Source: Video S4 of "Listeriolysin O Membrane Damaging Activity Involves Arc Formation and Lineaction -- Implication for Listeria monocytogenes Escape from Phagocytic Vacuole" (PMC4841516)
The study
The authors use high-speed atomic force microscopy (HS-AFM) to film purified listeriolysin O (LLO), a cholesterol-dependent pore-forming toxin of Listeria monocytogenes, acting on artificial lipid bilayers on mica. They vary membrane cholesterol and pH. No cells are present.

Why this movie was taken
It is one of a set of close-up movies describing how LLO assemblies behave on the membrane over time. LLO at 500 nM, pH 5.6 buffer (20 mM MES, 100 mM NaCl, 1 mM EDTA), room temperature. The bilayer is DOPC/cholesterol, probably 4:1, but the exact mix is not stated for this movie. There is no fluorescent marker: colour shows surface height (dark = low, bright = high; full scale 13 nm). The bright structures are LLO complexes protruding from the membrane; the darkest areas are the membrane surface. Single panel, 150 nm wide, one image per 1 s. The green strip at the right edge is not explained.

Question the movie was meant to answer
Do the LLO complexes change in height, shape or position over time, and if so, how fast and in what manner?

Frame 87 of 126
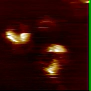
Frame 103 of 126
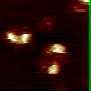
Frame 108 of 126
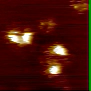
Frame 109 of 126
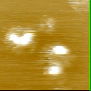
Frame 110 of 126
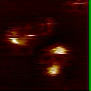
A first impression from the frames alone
Low material lies where no stable tall arc stood, suggesting mixed tall/low rings. Seen: low haze around the larger complex partly outlines a rounded contour in frames 101, 118, 119 and 123, apparently including part of the side that was always the C's gap. Above the V, a low patch appears in its open mouth (frames 87, 101), and by frames 117-118 it forms a broken loop joined to the tall remnant. Thus some low material appears before the neighbouring tall piece is lost, and on sides where no stable tall arc was seen. Inference: the tall arcs may be only the visible part of larger assemblies, with the remainder already lowered or added later in a low form. A low rim could tether the tall pieces, which would explain why separated fragments swing but do not diffuse away. The notes mostly attribute this material to mobile LLO or subunits lowered in place.

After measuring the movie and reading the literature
Toxin rings part standing, part sunk into membrane
In three filmed listeriolysin O complexes, faint low material increased on a side that looked open at about the time a tall part sank, giving part-tall, part-low outlines of a kind already published for this toxin.

Listeriolysin O builds tall arcs on the membrane (prepores, about 11 nm) that sink to a lower inserted state (pores, about 7 nm). The first reader saw low material where no tall arc had stood and proposed that tall arcs are the visible part of larger, partly lowered rings.

Limits first. The low material cannot be identified as inserted toxin: subunits are unresolved and my height scale is approximate. S5 has no matched control side, and its open-side region was picked from late low pixels. Two S4 measurements run against a lasting low rim: the C gap signal fell to 0.22 nm (control 0.09) by frames 122-126, and the V's other sides also rose.

What is seen: 3 of 3 complexes with a tall-to-low drop, in 2 movies, gained low signal on an open side at about the drop. In the larger C the excess over a control rose from 0.47 to 1.10 nm, about a third of it from the control falling. The gap was not always empty: 37% of it was tall at first, 2% by frames 65-81, when its low signal equalled the control (0.41 against 0.42). In the V the mouth rose slowly before the drop and then to 1.25-1.40, but that loop is elongated along the scan axis. Most low pixels lie on or beside former tall ground.

S5 is the clearest case, and a single one. One arm drops at frames 37-38; former-tall ground falls from about 6 to 1.2-1.5 nm and the open side rises from about 0.4 to 0.9-1.1 nm, giving a dark-centred loop beside a tall arc for about 138 s. The open side briefly read 0.94 before the drop (frames 29-32), then 0.42. S2 and S3 have no drop and no visible loop, but the simple low-pixel count in S2 (79) matches that in S5 (74), so it does not discriminate between them.

I conclude that mixed tall/low outlines are supported, while a low rim completing the ring beforehand is not. Cause, mechanism, continuity and tethering are untested. The V's loss coincides with a baseline jump, so tip effects remain possible.

The source paper shows these outlines in Fig 2d and 2f and mentions perimeter still edged by prepore, without describing open-side material. Partially inserted LLO rings with tall arc-shaped parts were published at the same pH (PMC5381700). What is left is second-scale timing in three complexes, with one long-lived loop.

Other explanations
1) Pre-existing hidden low rim completing the ring (first reader), about 0.1. FOR: V mouth about 0.5 by frames 45-81; S5 open side already 0.39-0.56 before frame 29 and 0.94 in frames 29-32 while the left arm stood. AGAINST: C gap equal to control in 65-81; S5 open side 0.42 in 33-36.
2) New low subunits recruited from solution or membrane, about 0.1. FOR: 500 nM LLO is present; material appears on ground seldom tall. AGAINST: timing follows loss of a tall segment; the authors never saw inserted arcs oligomerise further. No test here separates it fully.
3) Mobile subunits, tip streaking or feedback shoulders, about 0.2. FOR: noisy single frames, swinging fragments, V loop elongated along the scan axis, signal rising on the V's other sides, C gap fading. AGAINST: S5 loop stable in medians over 126 frames; C gap not elongated along the fast axis.
4) Tip-driven lowering as trigger, not exclusive of the above. The V's loss coincides with a baseline jump at frame 109 (background 8.8 nm); the C's at 82-83 does not. No force was varied, so untested.
5) Tethering by a low rim: untested. A shared membrane defect or neighbour contact predicts the same.

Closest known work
Nearest: PMC5381700 (opened), AFM of LLO at pH 5.5. About 40-50% of oligomers had arc-shaped parts 10-11 nm high in circular structures at least 7 nm high, called partially inserted. Same protein, pH and mixed-height ring. Differs: 1:1 POPC:cholesterol and about 5 min between time-lapse scans. Left as new: only the second-scale timing of low material on an open side, in 3 complexes.
PMC9884259 (opened): HS-AFM of streptolysin O; the height drop runs along the oligomer at 50-100 nm/s and some rings open outward first; a 'partial' state of hybrids was rare. Differs: other toxin, fast complete drop; no open-side low loop in the passages read.
PMC4381977 (passages opened): suilysin arcs and interlocked arcs perforate membrane, diameter expands about 8%, insertion concerted.
PMC4714976 (abstract only): force can cause the height drop in perfringolysin O.
PMC4043118 (abstract only): incomplete pneumolysin oligomers form pores.

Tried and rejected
The first registration (running correlation) jumped by about 2.5 px near frame 11; replaced by landmark alignment. After frame 109 alignment rests on the low patch, whose distance to the V had been changing, so never-tall counts for 116-118 carry an error of a few px. The polar maximum kymograph was swamped by tall flanks. 'Rim p90' figures were dropped because they include shoulders. Frame 109 was excluded from area claims because the baseline jump truncates heights. The first S5 centroid alignment shifted when the arms merged and was redone on the remnant's edges. Not run: a distance-matched control side in S5, repeat of the S5 result under a second alignment, and a statistic that allows for frame autocorrelation. The S5 open-side region was chosen from its own late low pixels, which biases its late value upward.

